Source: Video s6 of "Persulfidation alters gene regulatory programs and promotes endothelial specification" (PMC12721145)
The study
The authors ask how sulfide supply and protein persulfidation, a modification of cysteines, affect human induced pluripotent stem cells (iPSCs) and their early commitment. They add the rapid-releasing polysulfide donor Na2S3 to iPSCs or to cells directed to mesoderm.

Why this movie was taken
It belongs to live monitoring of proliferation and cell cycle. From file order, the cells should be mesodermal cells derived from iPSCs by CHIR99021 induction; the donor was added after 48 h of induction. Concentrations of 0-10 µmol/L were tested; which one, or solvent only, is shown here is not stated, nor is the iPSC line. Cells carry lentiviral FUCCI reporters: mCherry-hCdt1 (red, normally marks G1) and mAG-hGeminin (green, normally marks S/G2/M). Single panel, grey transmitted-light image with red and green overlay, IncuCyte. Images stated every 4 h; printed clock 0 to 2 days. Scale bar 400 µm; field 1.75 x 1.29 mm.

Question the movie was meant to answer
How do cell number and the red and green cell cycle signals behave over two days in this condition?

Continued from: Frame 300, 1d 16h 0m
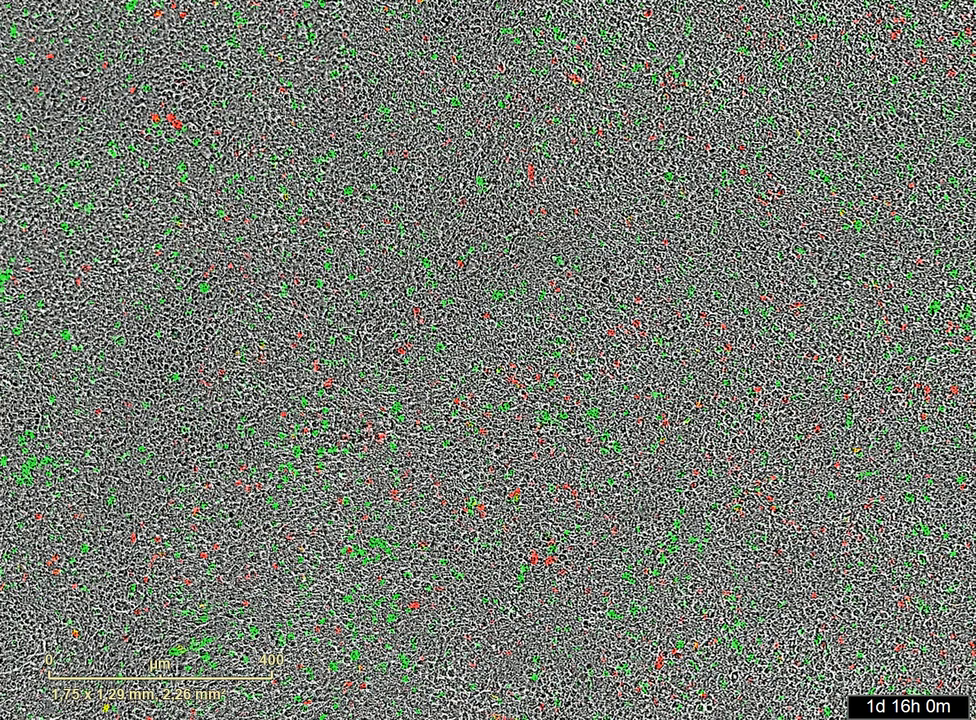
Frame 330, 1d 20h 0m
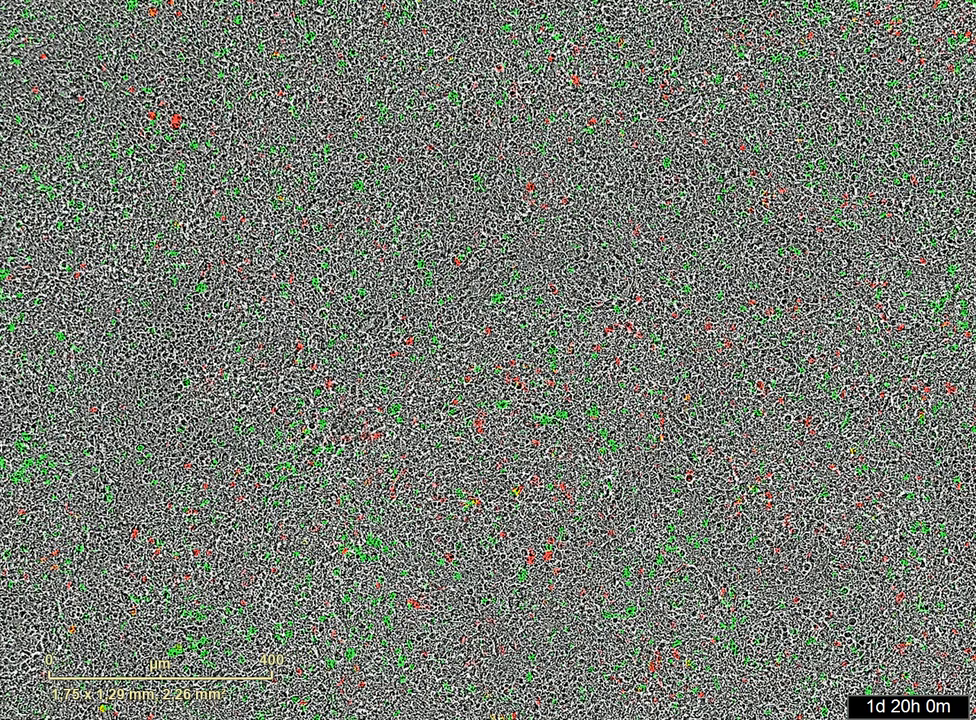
The mesodermal cells keep nearly the same cycle balance, so the plateau seen at 1 d 16 h broadly holds. Both probes are lower by only about a tenth, a difference too small to show further G1 lengthening. Several hGeminin groups persist in place, probably as related, strongly expressing cells.

Individual cells are as steady as the totals. About 60% of hCdt1-positive spots, and as many hGeminin-positive ones, find a spot of the same kind within a cell's width four hours later, ten times or so what chance would give for hCdt1. The packed cells therefore move little, and many labelled cells probably stay in the same phase. About half of the hCdt1-positive spots of 1 d 12 h still have one in place eight hours later; for cells with the 2–3 h G1 of human embryonic stem cells (PMC5720591) this would be surprising, so some cells have probably lengthened G1 or paused there. Strongly expressing clones replaced in place by siblings remain an alternative. One tight hCdt1-positive group is smaller, while others keep their signal. Elsewhere, hCdt1 and hGeminin still overlap in a pair that already overlapped at 1 d 12 h, so two abutting cells explain it better than one cell crossing G1/S.

The sheet remains closed, with only isolated rounded outlines, so widespread death or detachment is not evident.

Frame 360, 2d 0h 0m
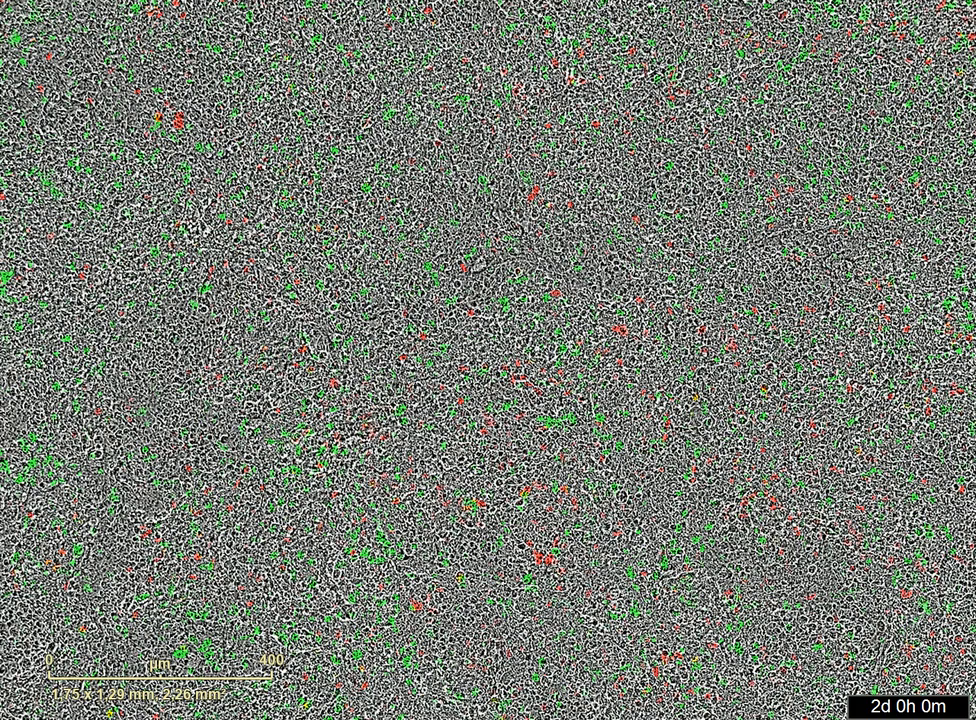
The mesodermal cells end the two days still carrying both probes at a nearly steady balance. Both labelled areas are slightly higher than at 1 d 20 h, by just under a fifth each, so the plateau holds; hGeminin-positive spots remain roughly twice as numerous as hCdt1-positive ones. About two thirds of spots of either kind still have a like spot in place four hours later, the highest persistence so far, so labelled cells now move and change phase little. One of several neighbouring, strongly hCdt1-positive spots now overlaps with hGeminin. It also overlapped at 1 d 16 h and was mainly hCdt1-positive at 1 d 20 h, so an adjacent hGeminin-positive cell explains it better than a single passage through G1/S.

Over the whole movie, hGeminin falls to about a quarter of its 12 h peak, and hCdt1 also ends below its 4–8 h level, having risen only transiently at 1 d 0 h. The balance has moved about threefold toward hCdt1, and the persistence of hCdt1-positive cells makes some G1 lengthening plausible, but lower reporter output in a crowded layer probably contributes too. The sheet remains closed without widespread death; because it was nearly confluent from the start, covered area cannot reveal cell number. Any polysulfide effect needs the matched control.

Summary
Mesodermal cells carry two alternating cell cycle probes: hCdt1 fragments accumulate in G1 and are destroyed as S phase begins, and hGeminin fragments accumulate through S/G2/M until APC/C removes them. At 0 h the cells form a nearly closed sheet with small gaps and many rounded cells. By 4 h both labelled areas rise about fivefold, too fast for growth alone, so reporter recovery or changed detection is likely. Through 12 h the cells fill the gaps and pack tightly, probably by division and crowding; hGeminin reaches its peak while hCdt1 already declines. hGeminin then falls steadily to about a quarter of that peak by 1 d 12 h. hCdt1 more than doubles at 1 d 0 h, but hGeminin hardly changes in that step, and hCdt1 rises at the same time in all companion movies, so a shared handling, feeding or imaging cause is likely to contribute. From 1 d 4 h to 1 d 12 h both probes fall, finally in proportion. From 1 d 12 h to 2 d levels and balance nearly hold, and labelled cells increasingly keep both place and phase. Lower reporter output, through silencing or crowding, or defocus in a thickening layer, probably contributes to the fall. The sheet stays closed, without widespread death.

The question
Partly. The reporter behaviour is visible: hGeminin rises by 4 h, peaks at 8–12 h, falls until 1 d 12 h and then levels off. hCdt1 rises early, dips at 16–20 h, peaks briefly at 1 d 0 h and ends below its 4–8 h level. The hCdt1-to-hGeminin balance moves about threefold toward hCdt1, but mostly because hGeminin is lost, so G1 lengthening is plausible, not shown. In other work, high density lowers the S/G2/M share of human pluripotent cells, by only about 7 percentage points (PMC5989659), so crowding could contribute but hardly explains the whole loss. Cell number is not answered: finer packing from 0 h to 1 d 0 h suggests an increase, but the sheet was almost confluent from the start and single cells cannot be counted reliably. The companion mesodermal movie has a nearly identical hGeminin course to 20 h, then keeps more hGeminin until about 1 d 20 h, and carries about twice as much hCdt1 at the end. Which of the two received more donor is not stated, and one field each cannot establish a dose effect.

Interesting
1. hCdt1-positive cells become persistent. The share of hCdt1 spots with another in place four hours later rises from about 13–20% at 12–24 h to about 68% at the end, against 5–10% by chance, and two groups can probably be followed from 12 h to 2 d. They could be sibling cells slowing or leaving the cycle together, or strongly expressing clones that move little. Confidence is high for persistence, low for cause. Single-cell tracking every 10–15 min with an EdU pulse would separate these.

2. hGeminin-positive cells show the same late rise in persistence, so the packed cells seem to mix less with time, whereas cluster positions at 12 h predict those at 2 d only weakly. In other work, mesoderm induction often brings epithelial–mesenchymal transition and migration; crowding may restrain movement here. Confidence is moderate. Sparse nuclear labelling, lower seeding density and E-cadherin/N-cadherin staining would test it.

3. Both probes rise together within 4 h, in both mesodermal movies but not in the two sparser cultures, where hCdt1 falls instead. Reporter synthesis may recover after handling, or cells may respond to fresh medium or, if present, donor; in mouse embryonic stem cells, feeding alone sends cells from G1 into S/G2/M (PMC8915856), though this would not raise hCdt1. Confidence is high for the rise, low for cause. Vehicle and no-handling controls, a constitutive nuclear marker and raw intensities with fixed thresholds would help.

